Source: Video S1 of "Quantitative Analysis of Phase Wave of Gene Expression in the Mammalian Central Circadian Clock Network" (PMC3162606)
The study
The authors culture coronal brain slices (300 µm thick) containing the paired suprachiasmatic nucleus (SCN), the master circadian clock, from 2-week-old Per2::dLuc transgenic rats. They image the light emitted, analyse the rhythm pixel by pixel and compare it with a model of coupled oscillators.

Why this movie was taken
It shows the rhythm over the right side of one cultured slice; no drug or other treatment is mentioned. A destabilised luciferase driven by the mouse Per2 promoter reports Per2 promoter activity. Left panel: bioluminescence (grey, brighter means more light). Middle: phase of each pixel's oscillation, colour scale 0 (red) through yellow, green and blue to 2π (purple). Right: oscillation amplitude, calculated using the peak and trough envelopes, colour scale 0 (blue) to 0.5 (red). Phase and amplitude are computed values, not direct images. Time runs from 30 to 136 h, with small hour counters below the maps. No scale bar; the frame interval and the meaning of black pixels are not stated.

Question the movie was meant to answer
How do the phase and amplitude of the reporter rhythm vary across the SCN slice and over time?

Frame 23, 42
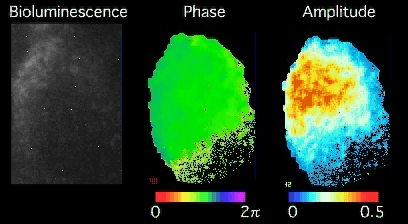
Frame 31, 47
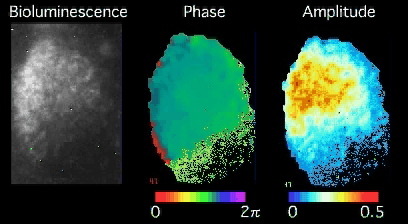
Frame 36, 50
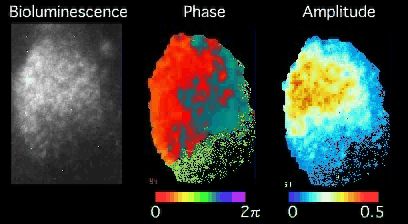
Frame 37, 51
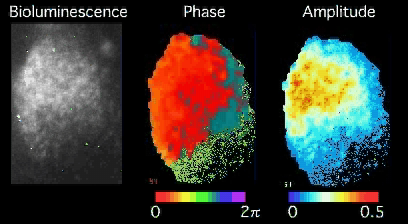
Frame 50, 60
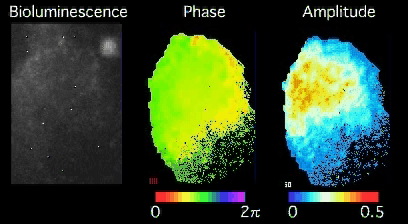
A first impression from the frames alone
A fixed island of early cells deep in otherwise late lateral tissue, present cycle after cycle. The frames show a patch only a few map pixels wide that is ahead of its immediate neighbours between peaks (about frames 15-30, 60 and 88-93). It is also among the first tissue near the lateral side to pass phase 0, at about 49-50 h (frames 35-36), 74 h (frame 74), 95 h (frames 107-108) and probably 117 h (frame 142). The notes treat the early islands as noise on a broad crest, and the central islands indeed do not return, but this one seems to recur in place. Noise in peak scoring should not choose the same spot in four separate crests. Inference: these may be cells with a shorter intrinsic period, weaker coupling to the lateral region, or a privileged connection to the medial or dorsal leaders. That would add a local feature to the smooth gradient. A fixed optical or detector feature, or smoothing that spreads one odd cell over a patch, remains possible.

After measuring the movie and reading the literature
A tiny early-running patch in the brain clock
In one cultured slice of the rat's master clock, one patch about 30 micrometres wide near the outer edge ran about an hour ahead of its neighbours in four of four daily cycles; it is the strongest of many lasting local timing differences that the authors had already reported in general terms.

The SCN is a sheet of coupled clock cells. In this slice Per2 promoter activity peaks first at the medial edge and last laterally. The first reader noticed a small group near the upper lateral rim that seemed early in every cycle, and asked whether it marks special cells. The cause cannot be tested here: there is one movie, one slice and no uncoupling. What can be tested is whether the early patch is real.

It is. In the phase map it appears as a separate early component in 4 of 4 crests, though only briefly in the third, with a local lead of 1.6, 1.3, 1.1 and 1.0 h. That map is computed from peaks of smoothed traces, so I returned to the light itself, registering the panels by shared defect pixels. The patch is ahead of its ring at 12 of 12 landmarks: peaks by 0.8-1.4 h, half-rises by 0.7-1.0 h, troughs by 0.6-1.0 h. None of 561 other lateral discs peaks earlier, relative to its ring, in any crest; at the first two half-rises and troughs a few do. Odd and even frames agree. No detected defect pixel lies there, and the bright round spot is about 35 pixels away and still faint when the lead is first present.

Several measurements narrow the claim. The patch is barely ahead of its medial side at two troughs and of its dorsal side at the last peak. A small neighbouring spot leads slightly more at the last crest. The patch shifts about six pixels, only partly with the tissue. And it is not unique: the fine pattern of early and late spots returns between successive crests (r about 0.66-0.69, chance maximum 0.21), including in medial tissue alone.

The tracked lead stays near 1.1 h over four cycles, so the cells are locked to the network. A shorter intrinsic period, weaker coupling, special input, or early cells at another depth all remain possible. So does the simpler description that this is the lateral tip of the early dorsal arch.

The paper states that the phase fluctuation pattern is stable and inherent, and attributes it to spread in natural frequency. Fig. S1c shows repeating islands just medial of this spot, and Fig. 2c contains a lateral notch that matches the patch, unremarked. A 2021 study named such stable groups 'phaseoids'. What is left is one well-measured example of a known kind. The test would be to uncouple the slice and compare the period of this patch with its ring.

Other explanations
1. Noise in peak scoring, about 2%. For: phase is built from peaks of 6-h smoothed traces. Against: troughs and half-rises lead too, odd and even frames agree, 4 of 4 crests agree.
2. Hot pixel, cosmic ray or detector feature, about 2%. For: hot pixels exist in the panel. Against: none detected at the site (nearest at bioluminescence (75,86)); the lead is 7-8 px wide; a constant offset cannot shift phase.
3. Light from the bright round spot upper right, about 3%. For: it brightens from about frame 28 and stays bright. Against: about 35 px away, outside patch and ring, and still near its minimum at the first trough, when the patch already leads by 0.61 h.
4. Lateral tip of the early dorsal arch, set off by late neighbours, rather than a separate group, about 30% as a description. For: at crest 3 the lead region joins the arch (176 px), separation lasts only 0.4 frame there, a persistent late strip borders it, dorsal lead is as low as 0.19 h. Against: separate component in 4 of 4 crests; dorsal lead about 1 h at peaks 1 and 2.
5. Early cells at another depth in the 300 um slice, about 15%. For: the image projects depth. Against: nothing; not testable here.
Rivals 4 and 5 are compatible with the main explanation, so the figures do not sum to 100.

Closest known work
PMC3162606 (source, opened): same slice, stable spatial phase fluctuation stated and plotted; does not name this patch.
PMC8431825 (opened in part), nearest outside paper: 'phaseoids', small groups of neurons stably out of phase with neighbours, found with a centre-surround phase filter in mouse PER2::LUC slices. Same kind of object and nearly the same measurement; their example differs by about 5 h, this patch by about 1 h, in rat Per2::dLuc.
PMC3017566 (passages): regional phase differences largely maintained over three cycles; regions, not a few-cell patch.
PMC9578605 (passages): rat Per2::dLuc, medial-caudal short-period and rostro-lateral long-period regions; no such patch in the passages read.
Left as new: only the size, place and four-cycle persistence of this one patch.

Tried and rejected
Peak-scoring noise: rejected by raw troughs, half-rises and odd/even frames. Detector defect: none at the site. Bright culture spot: too far, and faint when the lead is already present. Free-running shorter period: tracked lead does not grow. Uniqueness: rejected, the pattern persists without the patch. A wrongly placed mask in a check was redone in a check. A check was truncated and the drift part of a check failed; drift was measured in a check. Tests that could not be run: uncoupling, staining, other slices, raw data of the opposite SCN.

